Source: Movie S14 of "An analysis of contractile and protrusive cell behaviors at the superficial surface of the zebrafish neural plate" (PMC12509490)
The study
The authors film living zebrafish embryos at the level of the prospective hindbrain, while the neural plate moves towards the midline and begins to internalize to form the neural keel. They look at cell behaviour at the plate's superficial surface and at the thin, squamous, non-neural epithelium that covers it, the enveloping layer (EVL).

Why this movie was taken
It views the boundary between the EVL and the neural plate from the dorsal side in a Tg(ctnna-citrine)ct3a gene-trap embryo at 11.5 hours post-fertilization, with no other treatment. The single grey channel is citrine-tagged Ctnna (alpha-catenin), a protein linking cadherins to the cell cytoskeleton. It is a maximum intensity projection, so both layers appear in one focus: large cell profiles are EVL cells, smaller outlines near the centre are neural plate cells beneath. Frames are 5 s apart, 60 frames, about 5 min. Scale bar 5 µm.

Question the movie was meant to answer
Where is Ctnna found in the EVL cells overlying the neural plate, and how does its distribution behave over time?

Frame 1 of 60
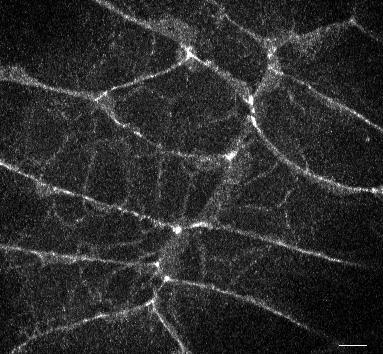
The enveloping layer (EVL) is a flat epithelial sheet held together by cadherin adhesions, stretched over a neural plate whose cells are converging on the midline and beginning to internalize. Alpha-catenin (Ctnna) links the cadherin-beta-catenin complex to actin. In other epithelia, tension opens its vinculin-binding site and strengthens that link, so Ctnna tends to build up where junctions are loaded. The movie asks where EVL cells keep Ctnna and whether that pool is stable or remodels over minutes.

At the start, the EVL is a continuous sheet, with Ctnna lining the borders of its large polygonal cells and concentrated at many of the vertices where three cells meet, points that probably carry pull from several junctions. The borders are not uniform: some are thin and sharp, others beaded, and several widen into diffuse bands, notably the one linking two bright vertices near the centre. These bands may be sloping or overlapping cell edges, or basal protrusions, flattened together by projection. Near them, a few very short junctions separate neighbouring vertices, a geometry compatible with neighbour exchange, though one frame cannot show it.

Beneath, neural plate cells carry much fainter Ctnna along narrow outlines, so their contacts probably hold less of it, although greater depth could also dim them.

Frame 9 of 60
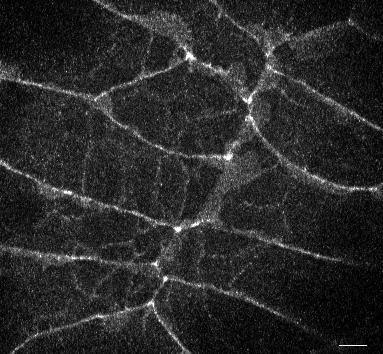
EVL cells appear to be pushing thin, Ctnna-containing sheets out from their borders while the junctions themselves stay put. Over about 40 s, the diffuse band beside the bright central vertex spreads into a broad lobe reaching a few micrometres across the neighbouring cell's territory. A smaller lobe grows beside the short junction just above, and another swells from the border between the upper vertices. The sharp Ctnna lines and vertex foci barely move, and the short junction persists, so no neighbour exchange has occurred.

Growth of several micrometres per minute suits actin-driven lamellipodia, probably extending basally under the adjacent EVL cell; projection hides their depth, so neural plate protrusions remain possible. This weakens my earlier reading of the bands as merely sloping edges. The EVL may thus combine a stable junctional Ctnna pool, which keeps the sheet connected, with a more dynamic protrusive pool, perhaps membrane-associated or cytosolic, that explores neighbouring cells.

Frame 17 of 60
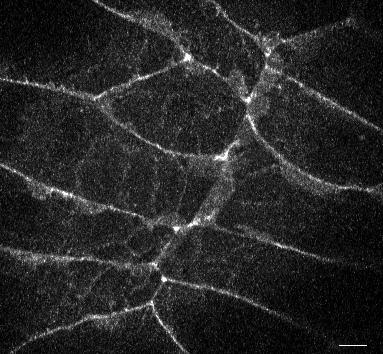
The EVL cells' protrusions are cycling: the lobe beside the central vertex withdraws while protrusion shifts to a neighbouring stretch of the same border. Over about 30 s the lobe fades and its edge pulls back roughly 3 µm, while the sheet halfway down that border starts to push out by about 1 µm. Below it, the diffuse band between the next two vertices sharpens into a thin line, and new fringes spread along the long curved border and the lower-left border. The lobes flanking the short upper junction remain. Such rapid, local reversal favours active lamellipodia over fixed sloping edges, probably through loss of actin polymerization and retrograde pull, although their depth is still unknown.

As the lobe retracts, Ctnna at the central vertex changes from a compact focus of about 1 µm into a bright, hooked bar reaching some 4 µm along the junction above. Clustering under tension could explain this, as could membrane folding or overlap in projection. So this vertex pool is less static than I suggested, even though the overall junction network holds and no neighbours have exchanged.

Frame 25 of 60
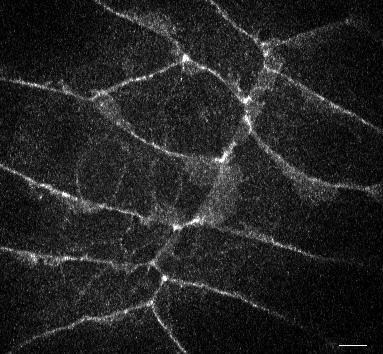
The EVL cells are sending out a second wave of protrusion along the border below the central vertex, mainly lower down than the lobe that withdrew, so different stretches of one border can protrude in turn. Over 40 s the sheet's outer edge advances roughly 1-2 µm over the neighbouring cell's territory. A second lobe fans out on the other side of that vertex, and others grow at the left-hand vertex and along the long curved border. Flanking the short upper junction, one lobe shrinks and the other breaks up into fine spikes. Slender, filopodia-like spikes about 2 µm long also rise from the border leading away from the left-hand vertex. Each border thus probably runs its own cycle of actin assembly and withdrawal, with both broad and spiky forms.

Ctnna fills the sheets as a faint, even signal with no sharp line at their leading edge, suggesting that it has not gathered there into mature junctions. At the central vertex, the hooked bar straightens into a beaded line along the junction toward the upper vertex, compatible with tension or with folded membrane unfolding. The junction network is otherwise unchanged, with no neighbour exchange.

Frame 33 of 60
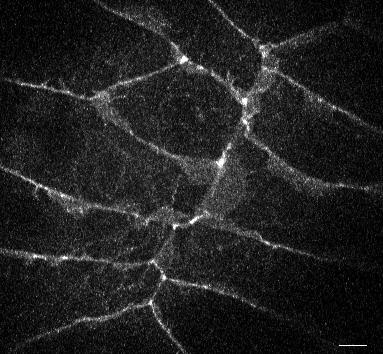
The EVL cells keep their protrusions out while the junction at the base becomes distinct, separating the two Ctnna pools more clearly. Below the central vertex, the sheet's outer edge advances only about 1 µm more, mostly in its upper half, and a thin, fairly straight Ctnna line sharpens along its inner edge. The lobe on the vertex's other side persists as a triangle over a different neighbour, so probably at least two cells protrude around this one vertex. Along the long curved border, the pointed lobe flattens into a band reaching back toward the upper vertices, as if protrusive activity shifts along the membrane.

The vertex's Ctnna bar, still about 4 µm long early in this interval, draws into a focus of about 2 µm within 20 s. This reversibility suggests local clustering or membrane folding more than steadily rising tension. The short junction below keeps its length of about 4 µm, and neighbours do not change.

The underlying neural plate outlines grow fainter as diffuse signal falls across the field, though several stay traceable. Since the start they have moved about 1.5 µm, in the same direction as the EVL vertices, which have moved about 1 µm on average, so the plate is not clearly sliding beneath the EVL here.

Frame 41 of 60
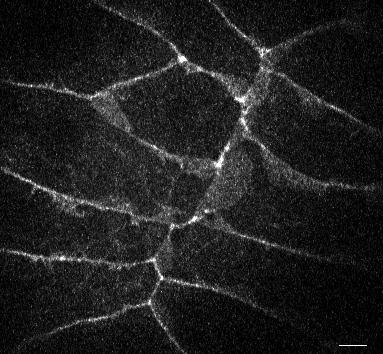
The EVL cells keep redistributing protrusions around a connected junctional network, with neighbouring borders in opposite phases. Over 40 s the large sheet below the central vertex stops advancing outward along its middle, where it holds at about 5-6 µm wide. Instead it rounds up and fills toward the short upper junction, while its lowest part starts to narrow. The triangular lobe across the vertex pulls back, losing about a third of its area. Between the upper vertices, fine spikes give way to a filled triangular web, suggesting a shift from bundled to branched actin, though actin is not labelled. The left-hand lobe becomes a compact wedge, while fringes on the two uppermost outer borders collapse to thin lines. Such asynchrony argues for local control rather than a sheet-wide pulse.

Ctnna still fills these sheets faintly and evenly, while the vertex foci stay brightest and no neighbours exchange. The thin line I described along the large sheet's inner edge softens, so it was partly a transient state of that contact, or of its overlap in projection, rather than lasting junction maturation. At the central vertex, by contrast, the focus draws out again into a bar of about 4-5 µm along the junction above.

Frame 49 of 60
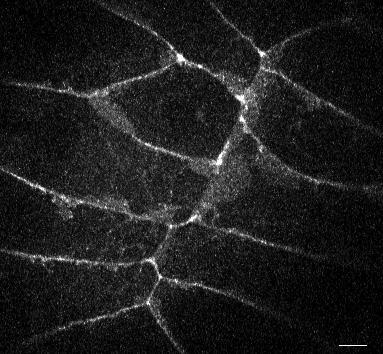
Several EVL protrusions now withdraw, while the junctions that anchor them stay connected. The narrow web between two lower vertices collapses within about 20 s to a thin band, and the small lobe below the large sheet also shrinks, leaving a sharper border. The triangular lobe left of the central vertex shortens, its adjoining border loses its small spikes, and the left-hand wedge narrows slightly. The large sheet lasts longer but has begun to contract: its far edge draws back by up to 1 µm and its lower margin pulls in, while its faint Ctnna signal keeps the same strength, so it is losing area rather than thinning uniformly. Local loss of actin assembly would explain this staggered withdrawal.

Protrusion has not stopped across the tissue, since a ragged, branched projection persists on the lower-left border and faint fringes appear beside the uppermost and lowest vertices.

At the central vertex, Ctnna stays drawn out as a continuous bar of about 4-5 µm along the junction toward the upper vertex, so this second bar is lasting at least as long as the first. Its return after the earlier focus supports reversible clustering or folding, without neighbour exchange.

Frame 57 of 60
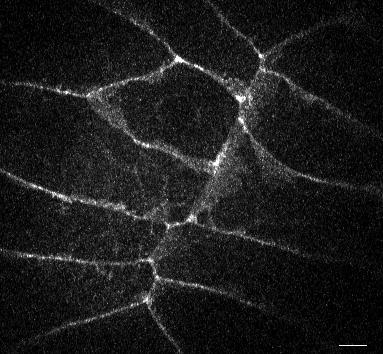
The EVL cells are exchanging one set of protrusions for another while their junctions keep the sheet connected. The large sheet below the central vertex retracts further: its outer edge draws back about 1 µm and it loses roughly a quarter of its area, while the Ctnna signal inside it hardly changes. The ragged projection on the lower-left border also collapses, leaving a thicker, smoother line.

Meanwhile, a faint, broad sheet beside the uppermost vertices spreads over the large cell to their right, its reach growing from about 3.5 to 5 µm. The border left of the central vertex broadens toward the polygonal cell's interior, opposite its earlier triangular lobe. A small lobe appears on that cell's upper-left border, and the web between two lower vertices re-expands. Protrusion from either side of a shared border would fit both neighbours being active, though projection cannot assign membrane ownership.

Ctnna persists as a bar at the central vertex, while its signal along the short junction between the two vertices above weakens without their separating, perhaps through redistribution or tilting of the contact. Neighbours remain unchanged, so nearly five minutes of protrusive cycling has not required cell rearrangement.

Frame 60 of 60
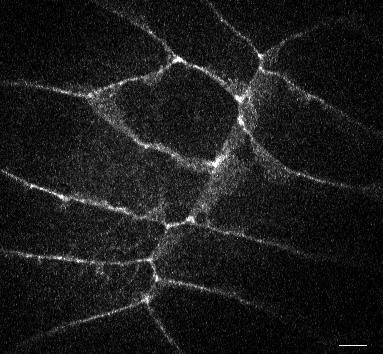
The EVL cells are still protruding at the end of the movie, although the large sheet below the central vertex has stopped shrinking rather than clearly re-advancing. Over 15 s its upper edge flickers out by about 1 µm and part of the way back, and its area stays near its lowest value. The faint sheet beside the upper vertices keeps its extent, a small fan fills in beside the uppermost right vertex, and the left-hand wedge hardly changes. Withdrawal at one border and growth at another therefore still coexist.

Ctnna at the central vertex bends from a straight bar into a shorter, broader hook, leaving the junction above it more diffuse. Along the short junction between the two vertices above, the signal stays low but the vertices remain about 4 µm apart and the contact can still be followed, so weaker Ctnna there has not meant loss of that junction. Changes in clustering or membrane tilt could explain both.

Over five minutes, Ctnna marks a connected junction network, strongest at many vertices, plus faint, short-lived sheets and fine spikes beside it. The EVL's borders thus seem both adhesive and actively protrusive, with no neighbour exchange. Whether the sheets contact the neural plate, or help it move, remains untested here.

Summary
The EVL is a cadherin-linked, squamous sheet covering a neural plate that is moving toward the midline. Ctnna couples its adhesions to actin, and here it outlines a continuous junction network with bright foci at many three-cell vertices (0 s). Beside these borders, the EVL cells appear to extend and withdraw thin sheets, and some fine spikes, carrying fainter Ctnna, at micrometres per minute. Below the central vertex, a lobe spreads by about 40 s and withdraws by about 75 s. A second wave then grows farther down the same border by 120 s, fills up toward the vertex by 200 s, loses about a third of its area by 280 s and then stays roughly level. Other borders cycle out of phase: late in the movie a new, faint sheet widens beside the upper vertices as this one shrinks. That favours local actin control over a sheet-wide pulse. The central vertex's Ctnna switches between focus (to about 60 s and again near 140-190 s) and bar (about 70-130 s and from 200 s). Short junctions change little in length, none is lost and no cells exchange neighbours. The neural plate outlines, faint from the start, weaken with the diffuse signal, but some remain traceable past 240 s. Adhesion and protrusion thus coexist for five minutes without rearrangement.

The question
The movie answers this partly. EVL Ctnna lies along cell borders, is strongest at many vertices, and extends faintly into broad sheets beside them (frames 1, 33, 60). Its junctional pattern persists as a network but varies locally between foci, bars and beads (central vertex, frames 1, 17, 33, 49, 60). This fits earlier work describing EVL alpha-catenin junctions as linear and stable compared with those of deeper cells [PMC5087688]. The sheet-like signal is far more dynamic, growing and shrinking within tens of seconds (frames 9, 17, 25, 33, 57). That these are basal, lamellipodia-like EVL protrusions is a strong inference: electron microscopy during gastrulation shows EVL cells extending protrusions against the basal side of their EVL neighbours [PMC2700972], and a companion recording of EVL actin shows similar dynamic sheets at cell borders. The projection itself cannot show their depth, which cell owns them, or whether they touch the neural plate. Neural outlines and EVL vertices drift the same way by roughly 1-2 µm, so sliding of the plate is not resolved. Diffuse signal falls by nearly half, possibly by bleaching, while the brightest vertices are near the top of the display range, which prevents comparison of absolute Ctnna levels over time.

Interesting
1. Protrusions recur at particular borders, notably the web between two lower vertices, which is wide at the start, thin by 80 s, out again by 180 s, thin near 230 s and wide again by 280 s. Below the central vertex, successive waves use different stretches of one border. Such borders may hold lasting Rac or Arp2/3 activity, or weaker adhesion. I am confident of the recurrence, not the cause. Mosaic membrane and actin labels would identify the protruding cell, and local Rac or Arp2/3 inhibition would test the mechanism.

2. Ctnna at the central vertex alternates between a focus of about 1-2 µm and a bar of about 4 µm, each lasting from about 50 s to more than 90 s. This could report fluctuating tension, cadherin clustering or membrane folding. The change is clear, but its meaning is uncertain. Fast z-stacks with a membrane marker would test folding; laser cuts and vinculin imaging would test tension.

3. Several junctions only about 2.5-5 µm long survive without resolving into neighbour exchange, even where the Ctnna signal along one of them weakens late in the movie. They may be mechanically stabilized, or five minutes may be too short. Confidence is moderate for stability and low for mechanism. Longer tracking with myosin imaging, with and without reduced contractility, would separate these.

